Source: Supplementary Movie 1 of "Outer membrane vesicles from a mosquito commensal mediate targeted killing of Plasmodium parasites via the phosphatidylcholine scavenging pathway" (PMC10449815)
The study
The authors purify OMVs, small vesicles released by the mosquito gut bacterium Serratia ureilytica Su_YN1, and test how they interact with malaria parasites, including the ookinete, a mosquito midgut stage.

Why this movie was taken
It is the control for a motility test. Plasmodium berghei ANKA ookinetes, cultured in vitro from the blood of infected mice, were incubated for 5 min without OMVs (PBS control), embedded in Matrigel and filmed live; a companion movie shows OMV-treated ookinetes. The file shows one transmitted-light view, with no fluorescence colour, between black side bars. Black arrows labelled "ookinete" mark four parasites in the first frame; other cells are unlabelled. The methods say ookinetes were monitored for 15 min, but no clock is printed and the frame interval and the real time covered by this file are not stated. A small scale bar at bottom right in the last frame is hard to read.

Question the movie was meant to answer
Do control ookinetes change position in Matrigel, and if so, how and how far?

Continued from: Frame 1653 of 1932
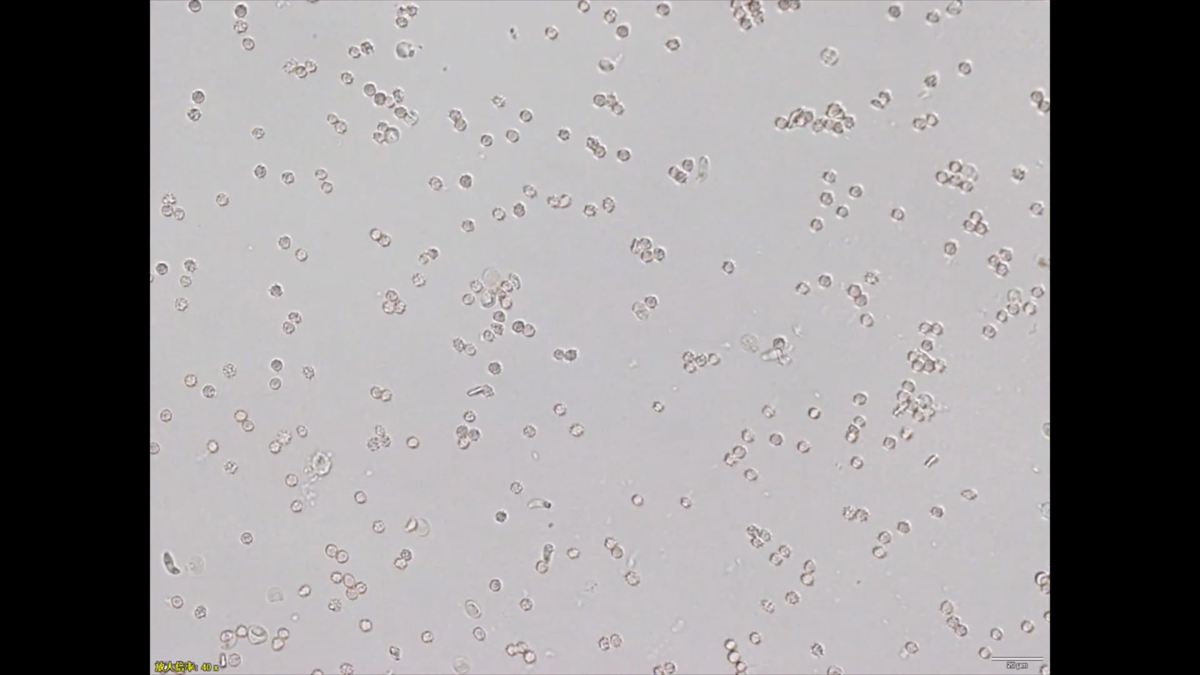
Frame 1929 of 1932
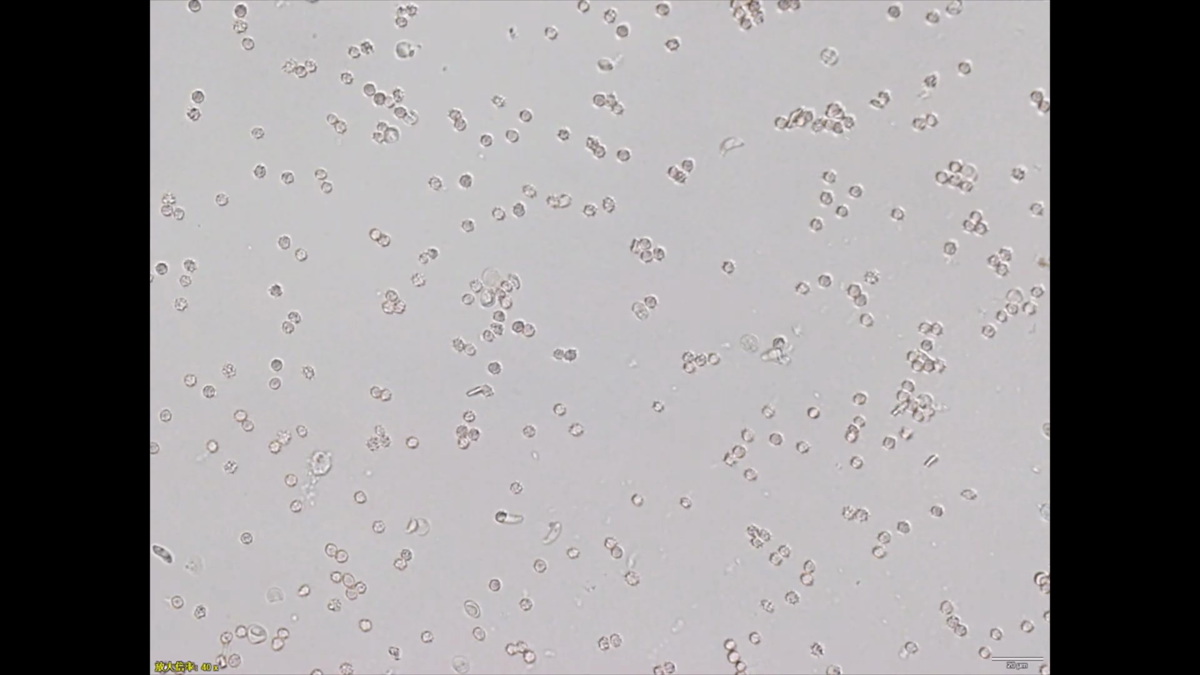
The control ookinetes are still gliding as the film ends, so their motility lasts through the whole file. The upper parasite pauses beside its cluster of erythrocytes, then moves about 14 µm away, changing from upright to an oblique crescent: travel and reorientation again occur together. The free crescent advances about 12 µm and now abuts an erythrocyte, which has not been displaced, so contact alone need not shift a neighbour. The third marked parasite moves about 8 µm off the erythrocyte it had crossed, passing through a nearly end-on tilt before it lies flat again; that erythrocyte relaxes almost to its original place.

The pigmented parasite near the edge swings to a flatter angle and shifts about 5 µm toward the field edge. The unmarked parasite near the corner stays among its erythrocytes, doubling back between the cell it displaced and another one, so it moves without gaining much ground.

Between mostly fixed erythrocytes, self-propulsion is clear, probably by the actin–myosin motor gripping Matrigel. The repeated alternation of curved, end-on and straight profiles during travel supports corkscrew gliding. Lacking a frame interval, these distances give no speeds.

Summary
Ookinetes glide without cilia. From other work, apical micronemes secrete adhesins and an actin–myosin motor drives these rearward, pushing a stiff, curved body forward. The labelled opening is a held picture; once live filming starts, the free crescent and the pigmented fourth marked parasite begin turning within a few dozen frames. The free crescent then circles in place, keeping its full curve: it completes one loop near frame 520, back within about 1 µm of its start. The pigmented parasite tilts end-on, lies down, and by 681 has moved a body length. Near 1000 the free crescent rolls over its long axis and begins to travel. Between 1009 and 1309 both it and the upper parasite advance while their bulge switches from side to side, as expected for corkscrew gliding. The lodged crescent displaces one erythrocyte near 700–760, bends around another between about 1380 and 1630, and moves on. The free crescent reaches an erythrocyte near 1860. An unmarked fifth parasite near the corner also glides and shoves an erythrocyte. The motor and adhesins themselves are not visible.

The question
Yes: control ookinetes change position by self-propulsion, turning and advancing while most erythrocytes stay fixed. Frames 1, 341, 521, 1309 and 1929 show it best. Start-to-end displacement is about 56 µm for the upper parasite, 40 µm for the free crescent, 33 µm for the lodged crescent and 31 µm for the pigmented fourth; all four can be followed continuously. These are minimum, in-plane distances, and loops make the real paths longer. There is no frame interval, so there are no speeds. "How" is answered in part: in-plane circling, end-on tilting, and side-to-side switching of the bulge during advance, which fits a corkscrew, though a flat view cannot give its handedness. In the companion OMV movie the clearest marked ookinete stays within about 1 µm and the other two look unmoved. One movie of each illustrates a difference but cannot establish it.

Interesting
1. Gel recovery differed between displaced erythrocytes. The one beside the turning crescent shifted about 3 µm near frames 700–760 and had not returned by 1929, and one shoved by the fifth parasite stayed about 4 µm away. The one the crescent later bent around moved 2 µm and then relaxed almost fully. Some pushes may tear or permanently deform the gel while others stretch it elastically. Confidence is high for the shifts and moderate for the cause, as contact force was inferred. Beads in Matrigel, with traction analysis, would test this.

2. The free crescent circled in place for about one and a third turns, then advanced after rolling near frame 1000. Circling along its own curve suggests the motor and grip were already working, and that geometry, not immature adhesion, limited travel. Confidence is high for the sequence in this cell and low for the cause. Tracking in 3D with a known frame interval, comparing gels of different stiffness or straighter mutants such as IMC1h-deficient ookinetes (PMC3402405), would test it.

3. A large, granular cell near the fourth marked parasite changed from a smooth to a knobbly outline between frames 65 and 341 without travelling. It could be a live leukocyte ruffling or a degenerating cell. Confidence in its identity is low; CD45 staining plus a viability dye would distinguish these.

